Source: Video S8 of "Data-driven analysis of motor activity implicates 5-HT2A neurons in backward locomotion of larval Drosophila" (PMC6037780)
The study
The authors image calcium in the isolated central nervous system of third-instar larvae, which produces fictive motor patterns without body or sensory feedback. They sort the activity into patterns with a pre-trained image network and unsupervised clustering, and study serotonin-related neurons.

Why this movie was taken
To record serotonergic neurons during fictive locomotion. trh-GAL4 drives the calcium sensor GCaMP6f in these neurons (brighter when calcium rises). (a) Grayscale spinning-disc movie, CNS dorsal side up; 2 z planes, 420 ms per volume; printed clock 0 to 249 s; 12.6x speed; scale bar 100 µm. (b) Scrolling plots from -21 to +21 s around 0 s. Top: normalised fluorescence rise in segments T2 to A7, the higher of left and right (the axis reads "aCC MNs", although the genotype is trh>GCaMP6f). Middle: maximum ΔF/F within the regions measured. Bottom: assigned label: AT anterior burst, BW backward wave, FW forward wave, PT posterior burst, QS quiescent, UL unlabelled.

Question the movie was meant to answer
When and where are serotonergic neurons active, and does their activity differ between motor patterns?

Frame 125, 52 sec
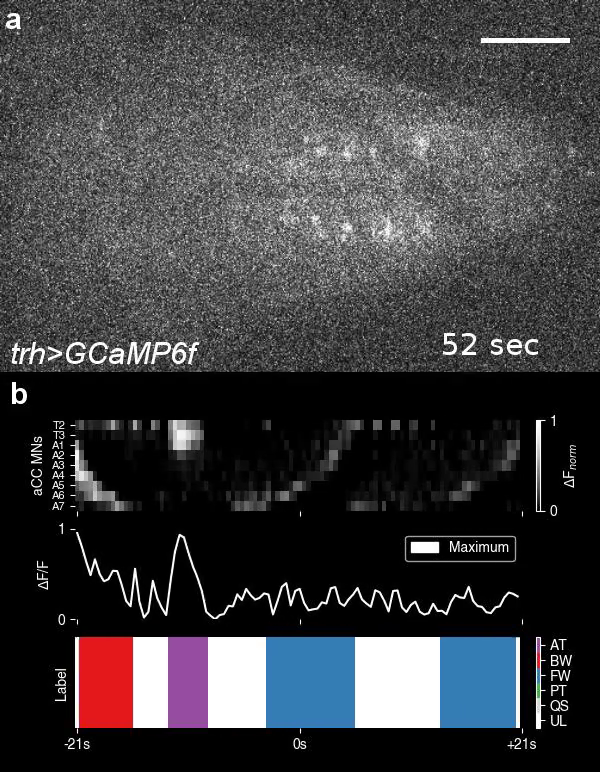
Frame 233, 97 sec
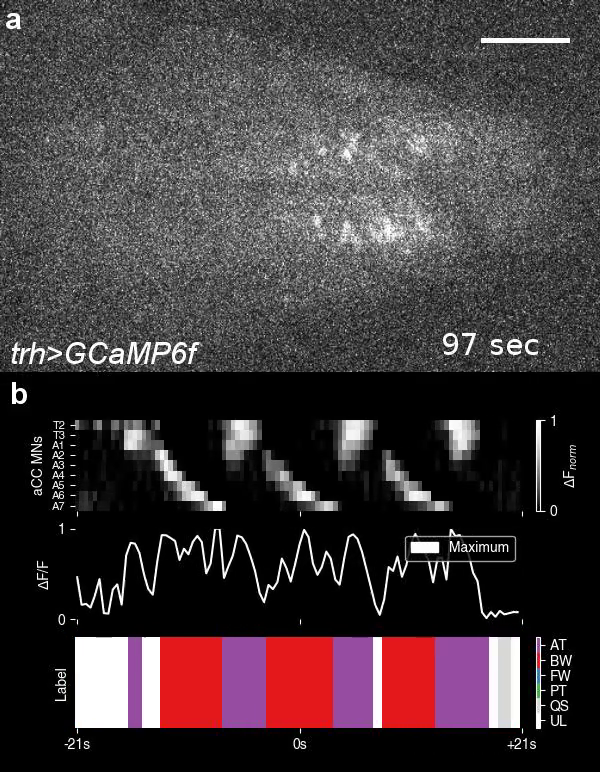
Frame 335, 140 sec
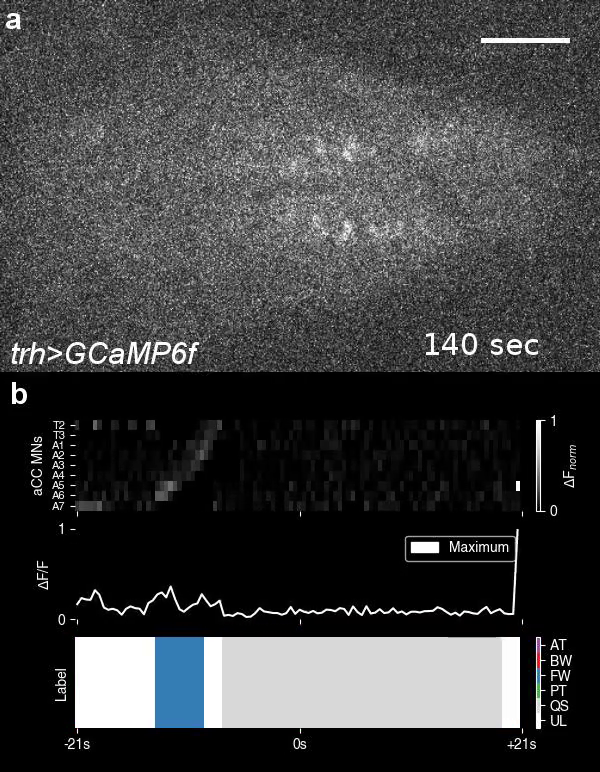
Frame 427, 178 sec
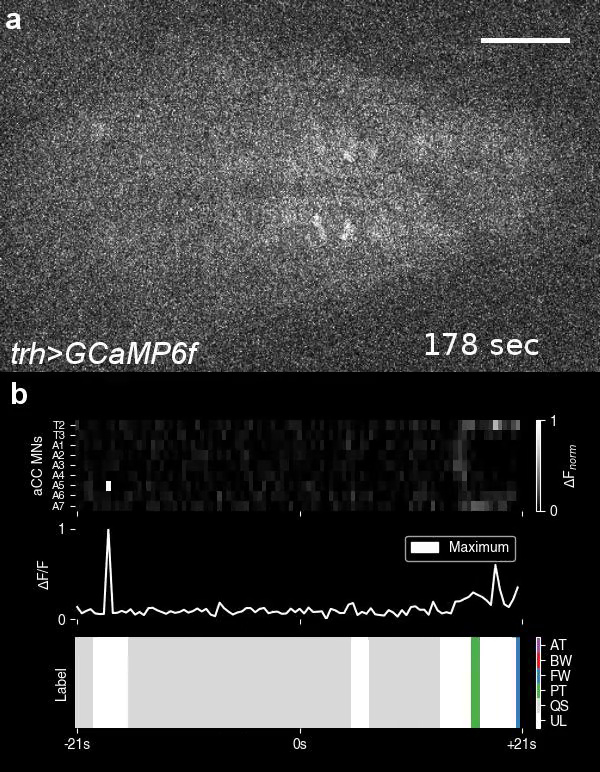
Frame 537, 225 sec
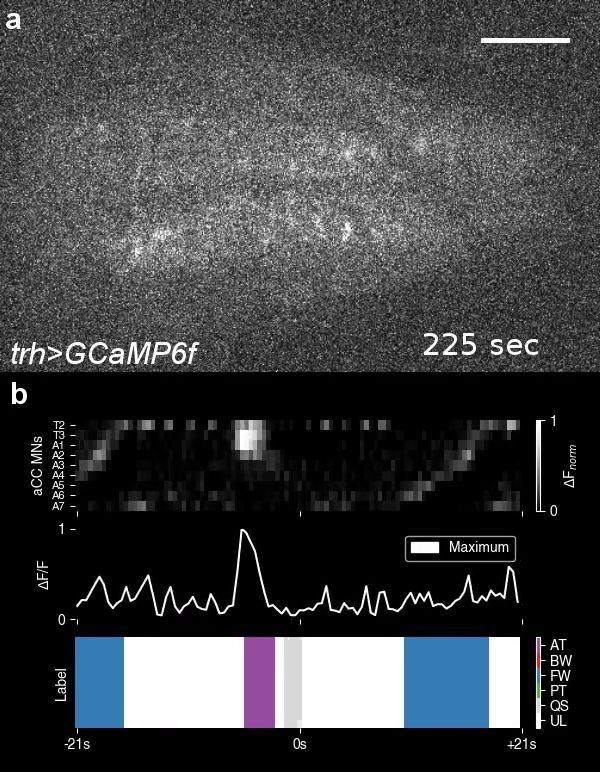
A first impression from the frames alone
Opposite ends of the cord are active together between waves and switch off as a forward wave leaves A6. Frames: the cluster and terminal segments are active together in most gaps, and both fall silent within about 1 s of each filmed forward wave leaving A6 (about 51, 67, 128, 201, 235 s). T2 returns when the wave reaches T2 in most cases. Known: A6 and A7 can show preparatory activity before forward waves [PMC10409504]. The simultaneous one-sided thoracic part is not explained by that. Inference: a long-range link or shared inhibition couples the two ends during waiting and is released or overridden by the wave.

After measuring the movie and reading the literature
Serotonin signals at both cord ends pause together
In one isolated fly-larva nerve cord, serotonin-neuron signals at the front end and in tail segment A7 were on together in the gaps between motor waves, and both were off within about a second of each of five forward waves peaking in segment A6.

What cannot be tested comes first. This is one preparation, no other serotonergic movie exists, single cells are not resolved, and nothing here tests cause.

Most serotonergic signals in the larval cord follow the wave: as fictive crawling passes a segment, it lights up. The two ends differ. A front group and the neuropil of A7 are lit in the gaps between waves, while A3 and A4 stay at resting level and A6 joins partly.

The first reader's observation holds. In 8 of 8 gaps A7 rises within 2.5 s of the front, and in 5 of 5 forward waves both are off within 0.9 s of the A6 peak. Overlap of on-times in forward periods is 0.88, against at most 0.65 when one trace is shifted; other thresholds weaken but keep this. Removing the passing wave and background leaves r 0.47, against at most 0.25 by shifting. A map of pixels following A7 picks out the front group.

Other measurements limit it. With backward waves included the correlation drops to 0.33, because those waves excite A7 strongly and the front only slightly. Anterior bursts also end the paired state, so shut-off is not particular to forward waves. The midline process follows less well: it is on with A7 off in 60 of 216 frames. The front is lopsided rather than one-sided; these neurons cross the midline to arborise opposite. The tip beyond A7 keeps its own timetable.

The best account is a shared interwave state. Larvae have a phase between waves when tail muscles contract and the head moves. Lemon and colleagues described subesophageal cells that peak when a forward wave reaches A6, drop, rebound after A1 and track A8 in backward waves, and proposed a link to the posterior abdomen. The front group resembles these cells. The long-range idea is therefore in print; serotonergic identity and matched front and tail epochs are what this movie adds.

Coupling is not shown. Within gaps fast fluctuations hardly correlate, and separate suppression of each end could give shared offsets, though less easily shared onsets.

Nor is generality. In the pan-neuronal movie the front dims at 3 of 3 forward waves, but its correlation with A7 is only 0.18; the motor-neuron movie lacks the pairing. By eye, 1 of 4 plotted serotonergic samples, this one, shows the front flicker clearly, perhaps because the regions start at T2. The source paper plots this row without comment.

A decisive test would image the subesophageal zone, T1 and A7-A8 in several trh preparations with motor activity in a second colour, then silence each end.

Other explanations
1. Separate suppression: the wave silences A7 by its own local after-effect and the front by wave-wide inhibition, with no coupling. For: S2's front also dims at 3 of 3 forward waves. Against: 8 of 8 onsets also match, and both stay off in the quiet minute. About 25% as the whole account; untested directly.
2. Optical or processing artefact. For: background r 0.31 with both ends. Against: partial r stays 0.47 with background removed, A3 shows no gap rise, ends are about 450 µm apart, raw pixels were used rather than the scaled plot. Below 3%.
3. A turning-like asymmetric thoracic program. For: one side is brighter. Against: the mirror side follows, and the thoracic bursts are timed differently. Serotonergic neurons cross the midline to arborise on the other side, and tilt could add asymmetry. About 5%.
4. A front rhythm such as feeding sharing the gaps. For: the commissure and arch wobble at about 0.4-0.6 Hz in gaps. Against: A7 shows no matching peak. Might add texture; about 5%.

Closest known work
Nearest: PMC4918770 (Lemon 2015; opened, passages read). Same: front-end cells peaking as a forward wave reaches A6, falling, rebounding after A1, tracking A8 in backward waves; a subesophageal-posterior abdominal link proposed. Differs: transmitter not identified in what I read, paired cell bodies, a peak rather than a plateau, no matched front and tail epochs in the passages read. Left as new: serotonergic identity, and matched on and off times of front and A7, in 1 preparation.
PMC10409504 (Liu 2023; opened). Same: A6-A7 preparatory synchronous activity between waves, tail contraction with head movement. Differs: A31c and motor systems, not serotonin or a front partner.
PMC4637366 (Pulver 2015; opened): synchronous starts at posterior or anterior ends, asymmetric anterior activity; T1 and the subesophageal ganglion not analysed.
PMC2268740 (opened): anatomy; three serotonergic pairs in T1, contralateral arbors, dense A7 neuropil partly from A8 cells.
PMC11965661 (opened): left-right symmetry only.
PMC6264072 (search abstract only): olfactory descending neuron that induces stops; a lead.

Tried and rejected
Glare, drift and repeated frames rejected. 'Specific to forward waves' rejected: 3 of 3 anterior bursts also end or dent it. Strictly one-sided rejected. 'Terminal segments and beyond' narrowed to A7, with A6 partly: the tip spikes on its own schedule at 47-52, 76-82, 129-131, 227-229 s. A fixed leader rejected: order depends on threshold. Fast coupling within gaps not found; the same measure does find commissure-arch coupling (0.52), but noise would hide a weak one. Searches found no serotonergic report of the pairing; limited to PubMed Central titles and abstracts.

